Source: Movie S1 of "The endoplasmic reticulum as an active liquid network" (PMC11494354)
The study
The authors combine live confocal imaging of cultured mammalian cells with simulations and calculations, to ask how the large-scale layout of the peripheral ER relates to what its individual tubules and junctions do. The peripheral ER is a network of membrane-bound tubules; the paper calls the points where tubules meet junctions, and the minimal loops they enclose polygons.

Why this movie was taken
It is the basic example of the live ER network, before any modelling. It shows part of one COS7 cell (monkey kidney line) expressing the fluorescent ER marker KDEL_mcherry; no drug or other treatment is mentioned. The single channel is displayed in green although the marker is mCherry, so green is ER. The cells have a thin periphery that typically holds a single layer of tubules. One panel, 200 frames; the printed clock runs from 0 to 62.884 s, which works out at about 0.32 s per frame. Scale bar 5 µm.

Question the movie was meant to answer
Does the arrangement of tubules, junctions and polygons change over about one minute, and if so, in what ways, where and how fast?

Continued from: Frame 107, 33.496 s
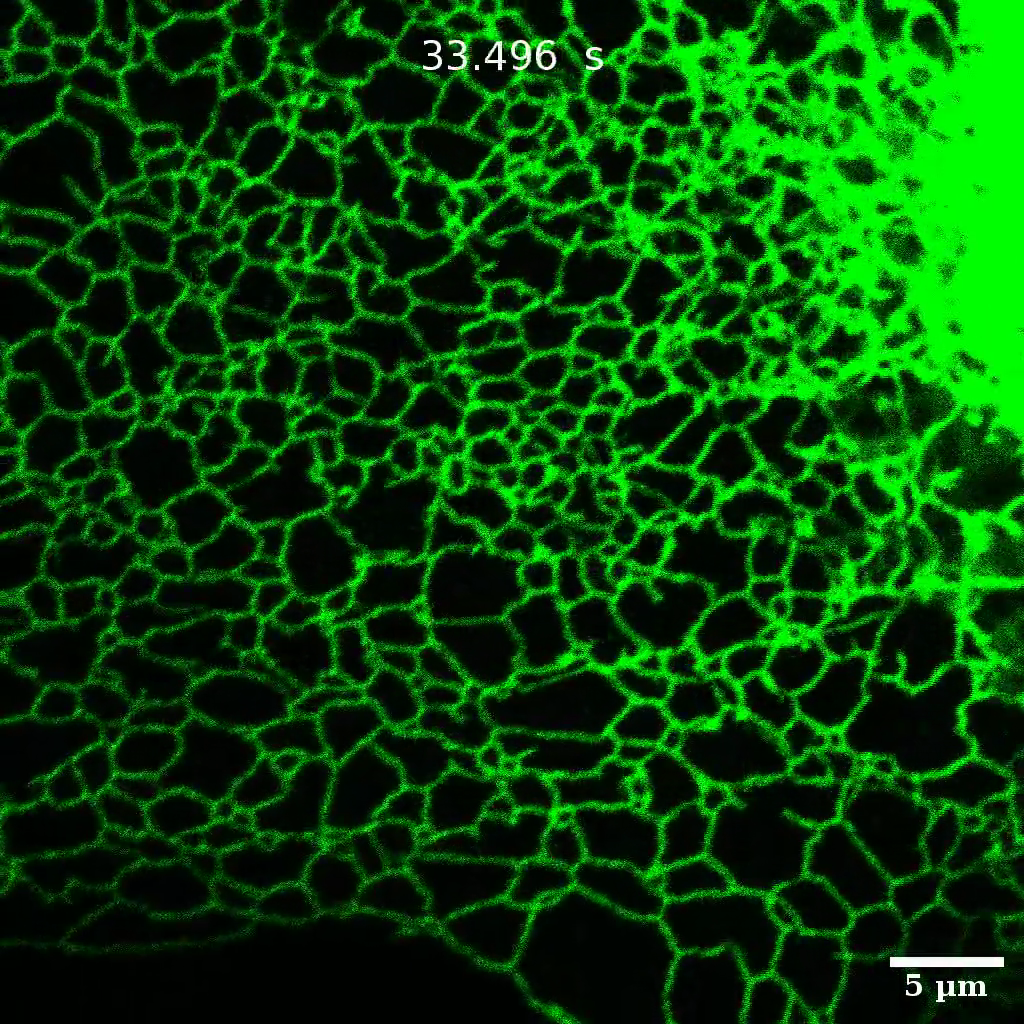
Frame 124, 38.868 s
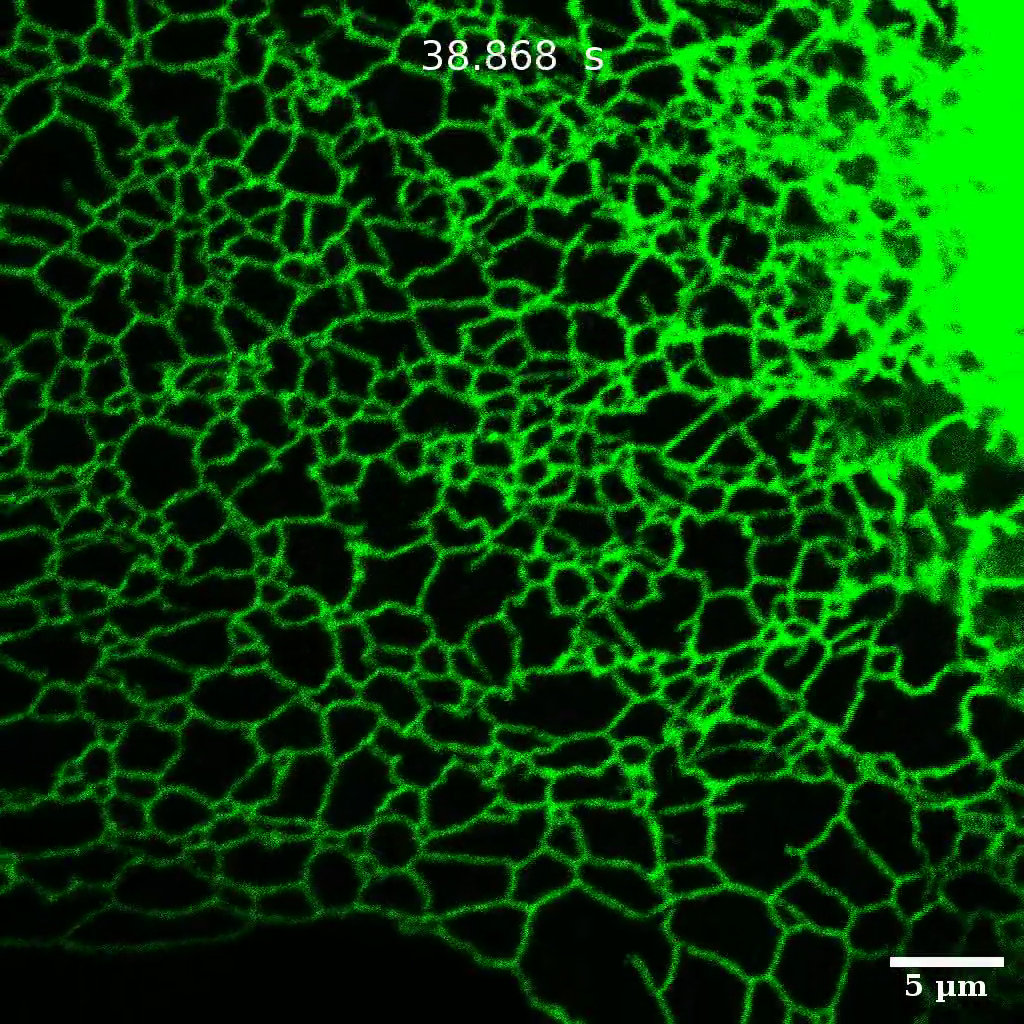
The ER keeps its recent large partitions but shifts them, while briefer links come and go. North of the bundle, the nearly 4 µm bridge still divides its polygon. Its far end has slid about 1 µm down the side wall toward the bundle, so the bridge bows and the space beneath shrinks, as expected if tension moves its junction. A short new tubule begins to subdivide that lower space. Above the bridge, a spur grows from the side wall and touches the upper wall at about 36.3 s. It has let go again within a second, then shortens and is gone by 38.9 s: a link that failed to last. The long-unfused projection near the lower edge is reduced to a stub, consistent with tension reeling in a tip that found no partner. Meanwhile, a tubule about 1.4 µm long ends freely at the opposite side of that space, and another, roughly 2 µm long, projects into the large polygon along the cell edge, probably as new extensions.

Nearer the cell centre, the triangular and arched polygons give way to slanted, nearly parallel tubules and smaller loops. Above them, a rounded polygon about 2 µm wide opens by about 37 s and persists, with a free end inside. Farther out, a 3.6 µm polygon keeps its outline. The distant free end is fainter, through retraction or loss of focus, so its long pause may be ending.

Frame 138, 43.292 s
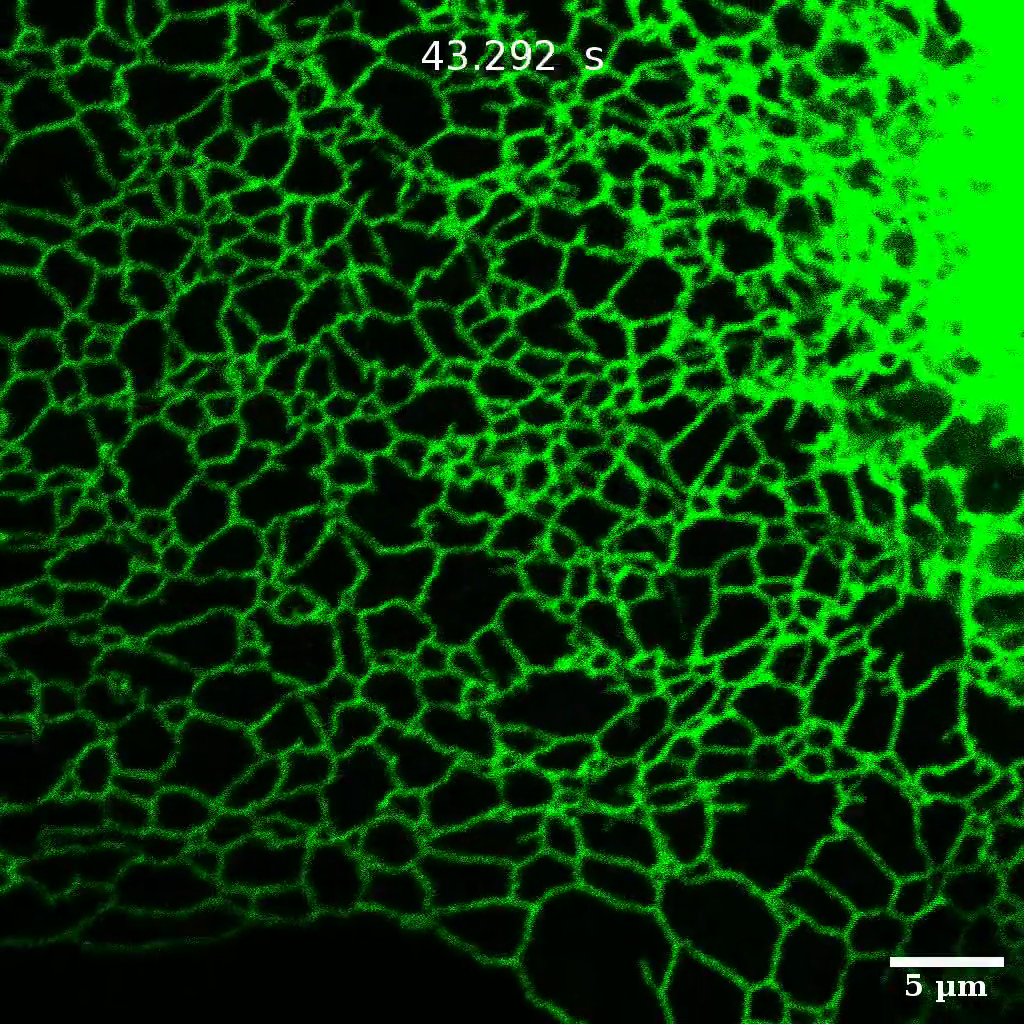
The ER keeps turning over its internal connections, retracting some projections and bridging gaps elsewhere. The clearest cycle is at the lower edge. A faint tubule starts beside a vertical wall at about 39 s, passes that wall's lower junction and extends about 3 µm into the polygon below by 41 s. It finds no partner, and its tip draws back just as quickly, to nothing by 43.3 s. Growth and retraction at similar micron-per-second rates fit a tip that is pulled out, released, and then reeled in by tension. Nearer the cell centre, the free end inside the rounded polygon shortens to a stub by about 40.4 s and is gone by 41 s. The polygon then stays mostly clear. Just toward the cell edge, the slanted parallel tubules converge by about 41 s into a triangular polygon, probably as their junctions slide.

Partition also continues. The 3.6 µm polygon that had kept its outline is now cut by a crossing tubule, and near the cell centre a tubule about 3 µm long spans a large open space beside the thick, wavy tubule, which has straightened. Pulling and fusion are likely, though sideways displacement is possible.

Also at the lower edge, the old stub has nearly vanished, while both newer free ends remain unfused. The distant free end is still there, so its earlier dimming was probably loss of focus, not retraction.

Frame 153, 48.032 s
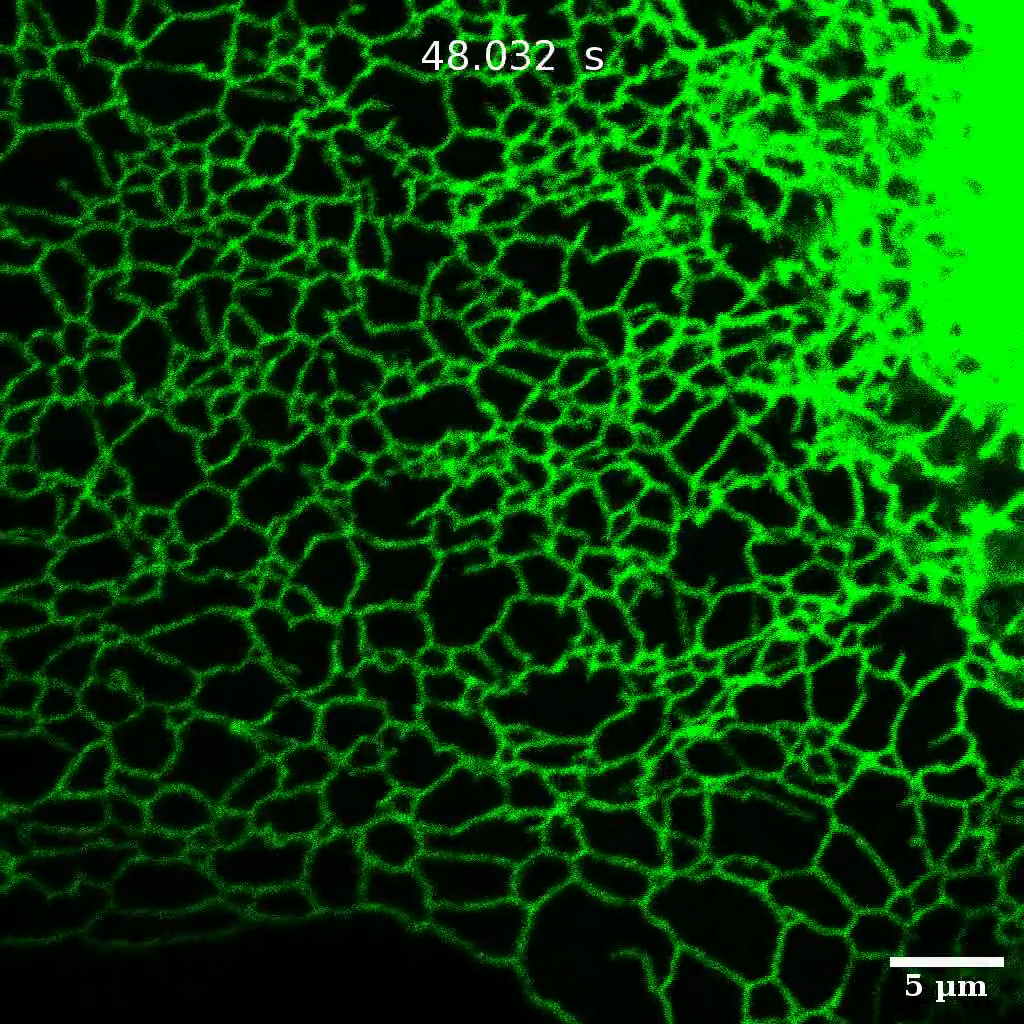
The ER keeps opening polygons and extending tubules, and the same projection can pause before growing again. Near the cell centre, just outside the dense ER, the wall between a polygon and the narrow space beneath it is lost or displaced within about a second. The resulting opening, about 3 µm across, then persists to 48 s, so a fast event produces a shape that holds for several seconds. Wall detachment with tension pulling the outline open is likely, though junction sliding could do the same.

In the large cell-edge polygon, the unfused free end lengthens by over 1 µm and its tip bends sideways, probably because a motor or growing microtubule end is steering it; it still has no partner. The other lower-edge projection, paused since the previous interval, tilts toward the upper wall from about 46.5 s, and a faint tubule then runs on beside that wall, its end about 3 µm farther along but still free. Below it, another tip emerges from a junction at about 45.8 s, runs some 2 µm beside the lower wall and joins it by about 47.4 s. It leaves a thin, doubled wall. Growth close beside an existing tubule would follow if both share a microtubule.

The slanted tubules nearer the cell centre and the polygon north of the bundle persist, and the distant free end remains paused.

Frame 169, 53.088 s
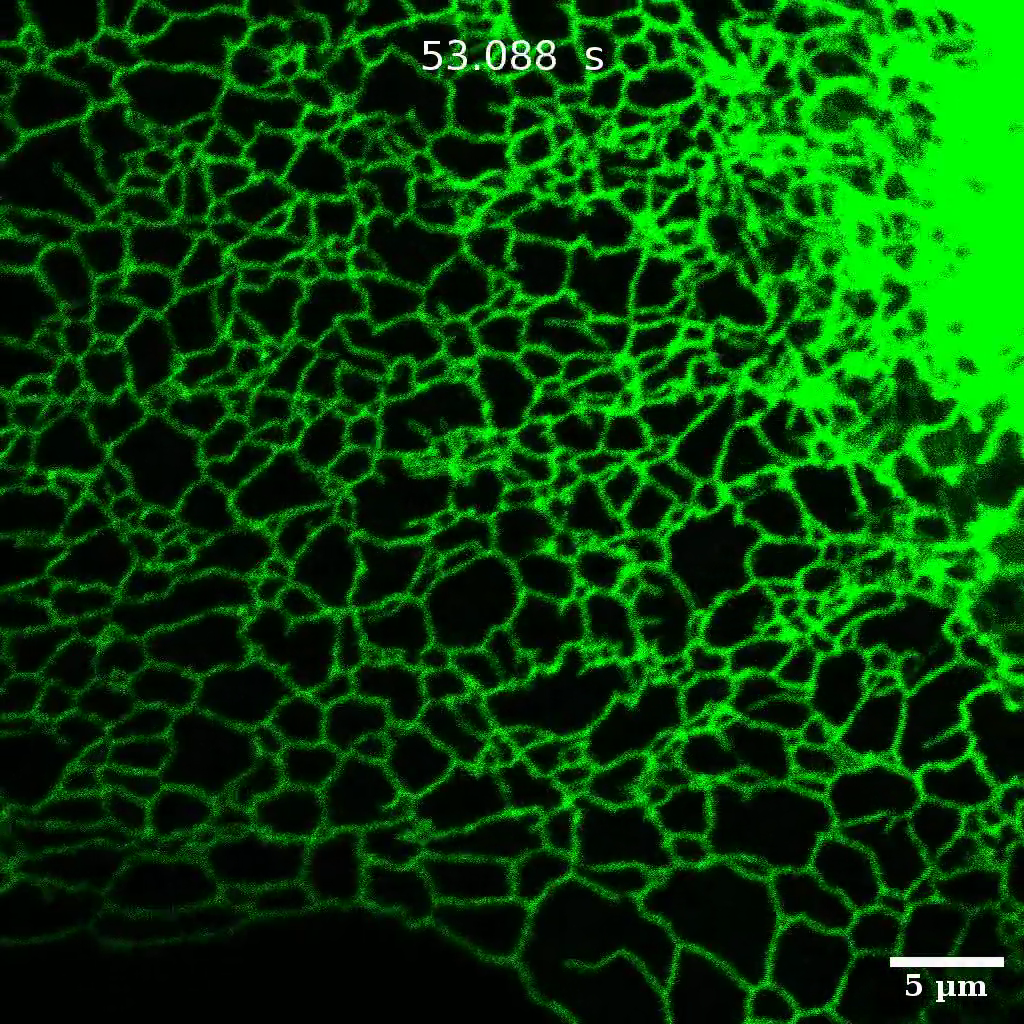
The ER continues to bridge some gaps while other tips advance, slip back and try again. Far from the cell centre, the long-paused free end resumes growth: from about 49 s it straightens and extends, roughly doubling to nearly 3 µm by 53 s. Its shaft as well as its tip is extended, so better focus alone does not explain this. The pause was therefore reversible. Nearer the cell centre, the free end that had projected into open space becomes part of a continuous crossing tubule by about 50.6 s. It reaches a bright junction cluster roughly 2 to 3 µm away, and the connection is still there at 53 s. Pulling followed by atlastin fusion is likely, though a neighbouring wall may have swung over to meet it.

In the large cell-edge polygon, the bent projection gains about 2 µm overall yet remains unfused. It advances until about 50.9 s, recoils by about 1 µm within a second, then regrows, as if its tip briefly lost its grip. The projection along the upper wall of the neighbouring polygon also shortens, by about 2 µm.

In the middle of the network, a 4 µm polygon loses the free segment inside it and becomes rounder, consistent with tension evening out its walls. Toward the lower edge, a new cross-wall encloses a smaller rounded polygon.

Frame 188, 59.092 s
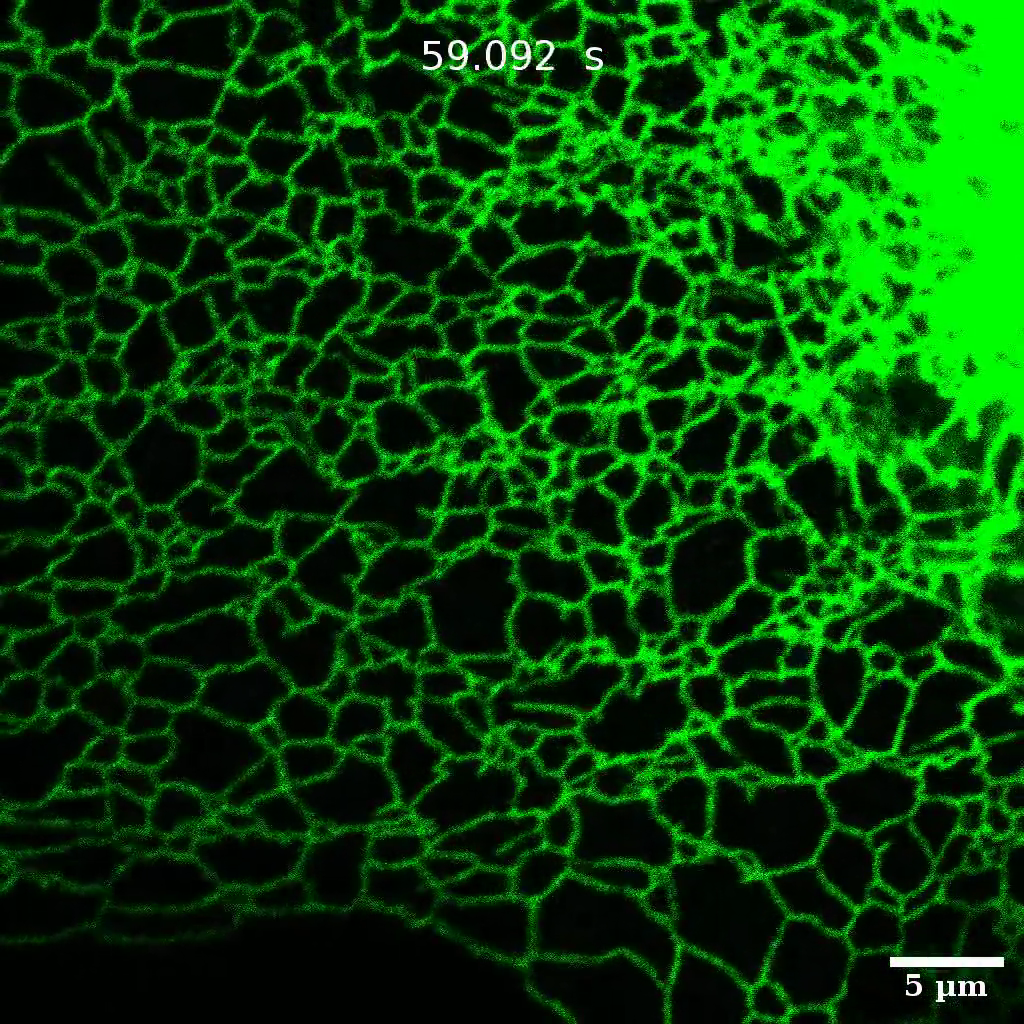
The ER completes two long-pending connections, showing that an unfused projection can persist for many seconds and still find a partner. In the large cell-edge polygon, the bent projection extends across the remaining 2 µm or so and joins the far wall by about 55 s, dividing the space; the bridge is still there at 59 s. It keeps its bend, which fits a tip led along a microtubule and then fused, probably by atlastin. Nearer the cell centre along the lower side, another free end now runs into the junction it faced.

The opening just outside the dense ER stays undivided, a smooth oval 9 to 10 µm² in area that lengthens slightly to about 4.5 µm, as expected if tension evens an outline that nothing is crossing. By contrast, the rounded 4 µm polygon in mid-network becomes squarer, probably because its junctions are being pulled outward.

New projections replace those consumed: a straight tubule of roughly 3 µm ends freely in the open space south of that polygon. The distant free end remains unfused, with at most slight lengthening, and a second, shorter tubule now ends freely in the neighbouring space.

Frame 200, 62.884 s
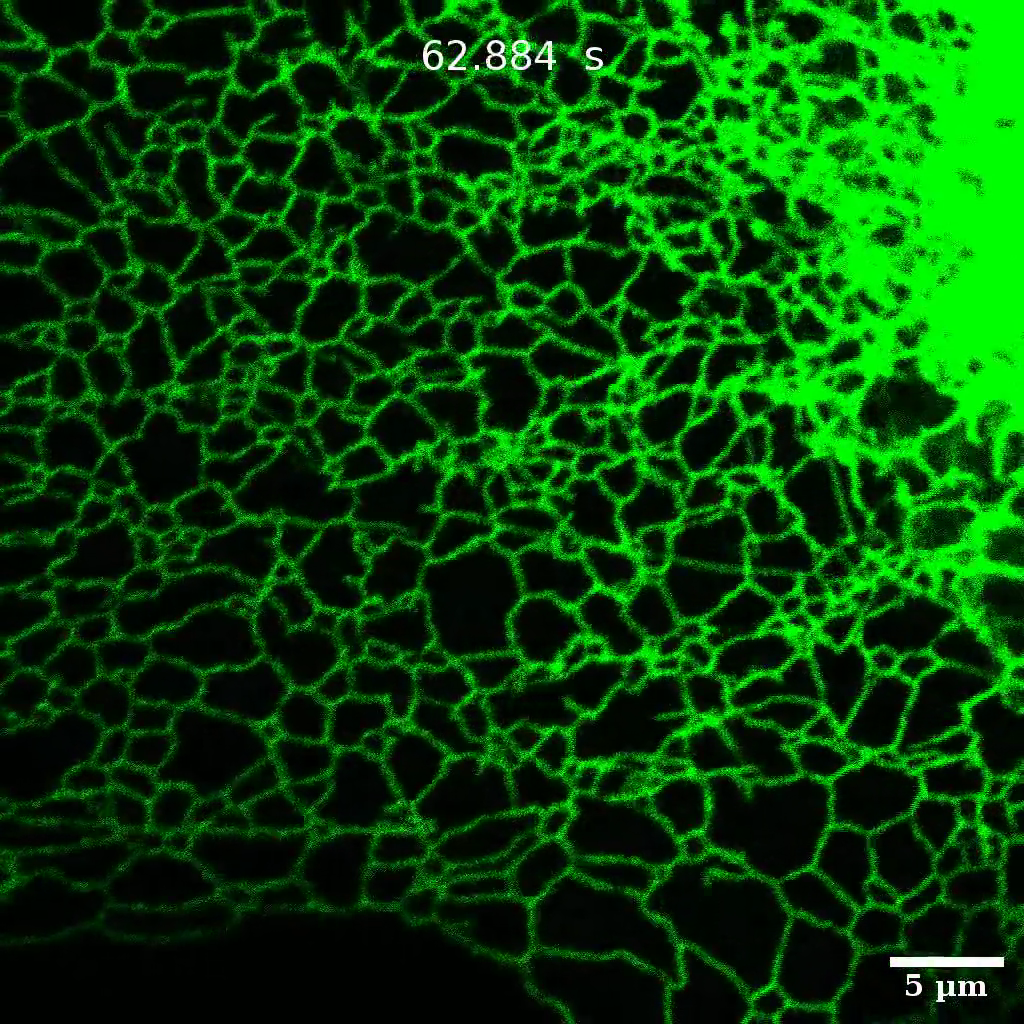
The ER ends the minute still exchanging partitions locally while staying one connected network. Far from the cell centre, the free end that had been paused for most of the movie crosses the last micron or so and becomes continuous with the wall it faced by about 61.6 s. The connection is still present in the last frame, so a stalled tip had kept the ability to grow and, probably, to fuse. Just outside the dense ER, the smooth oval polygon is crossed by a straight tubule of roughly 3 µm, which appears by about 62 s and splits it almost equally. Pulling and fusion probably did this; the space had stayed open for nearly 18 s. Closer to the cell centre, a tubule 2 to 3 µm long appears by about 61.6 s, parallel to an existing wall, either growing along a shared microtubule or splitting from that wall.

The 3 µm free tubule south of the mid-network polygon shrinks to a hooked stub, consistent with retraction. At the cell edge, the bent bridge holds, while a neighbouring wall's upper junction slides by about a micron.

Over 63 s, remodelling was local, widespread and uneven: individual links changed within seconds, while the overall mesh was retained.

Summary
The peripheral ER of this COS7 cell is one connected tubule network, shown by KDEL_mcherry, which should report its lumen. In other work, motors and growing microtubule ends pull out tubules, atlastins fuse them into junctions, and membrane tension shortens tubules and closes small polygons. None of these agents is labelled here, but the events fit that scheme. In the first 2.5 s, one tip near the cell edge crossed an existing tubule and ran on, covering 6 to 7 µm and dividing a large polygon. At 10–13 s, a tubule sprouted from a wall and crossed another polygon. From 20 to 33 s, a growing tip made a lower-edge loop that later closed almost to a single tubule, and two long-lived polygons were partitioned. The partition north of the thick bundle lasted, its junction sliding by about 1 µm, whereas other links or projections failed within seconds. A bent cell-edge projection lengthened from about 43 s, recoiled once and joined the far wall by about 55 s. Through 62.9 s the network stayed connected, with polygon sizes still widely mixed.

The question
Yes, the arrangement changes: the movie shows this clearly, but answers where and how fast only partly. Comparing 0 with 14.852 s shows many polygons redrawn; 33.496 s shows new partitions, and the one north of the bundle is still present, displaced, at 48.032 s. The unfused cell-edge projection at 48.032 s is a bridge at 62.884 s. Tubules sprout, extend, retract, join and detach, and junctions slide. Single events take one to several seconds; tips advance at somewhat under 1 to nearly 3 µm per second. The tubule pattern's correlation with itself falls to about 0.66 after 6 s, 0.47 after 16 s and 0.2 after a minute. Overall character is retained: in a fixed peripheral area the ER encloses 172 to 192 resolvable polygons with a mean area of 1.9 to 2.3 µm² throughout, with no trend. Events occur throughout the periphery, but unevenly, with some outer shapes lasting longer. Focus drift, dense clusters and saturation near the cell centre limit matching.

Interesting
First, one free end far from the cell centre stayed unfused and nearly paused for about 48 s while neighbours changed, then doubled in length by 53 s and joined the opposite wall at about 61.6 s. It may have been tethered to a microtubule or another organelle, or have waited for a motor. The pause and restart are fairly certain, the cause a guess; co-image microtubules, mitochondria and endosomes, or depolymerise microtubules.

Second, a dense patch in mid-network is recognisable near the same place at 0, 14.852, 33.496, 48.032 and 62.884 s, although its tubules rearrange. It could be a tubular matrix, a small perforated sheet, or tubules gathered around another organelle. Persistence is moderately sure, identity unknown; super-resolution imaging with a membrane marker, or correlative electron microscopy, would help.

Third, along the lower cell edge, many polygons are elongated parallel to the edge, at both 0 and 62.884 s, and more consistently aligned than those deeper in the periphery. Edge-aligned microtubules or cell-edge confinement could cause this. Moderately sure; measure tubule orientation against labelled microtubules and repeat after nocodazole.

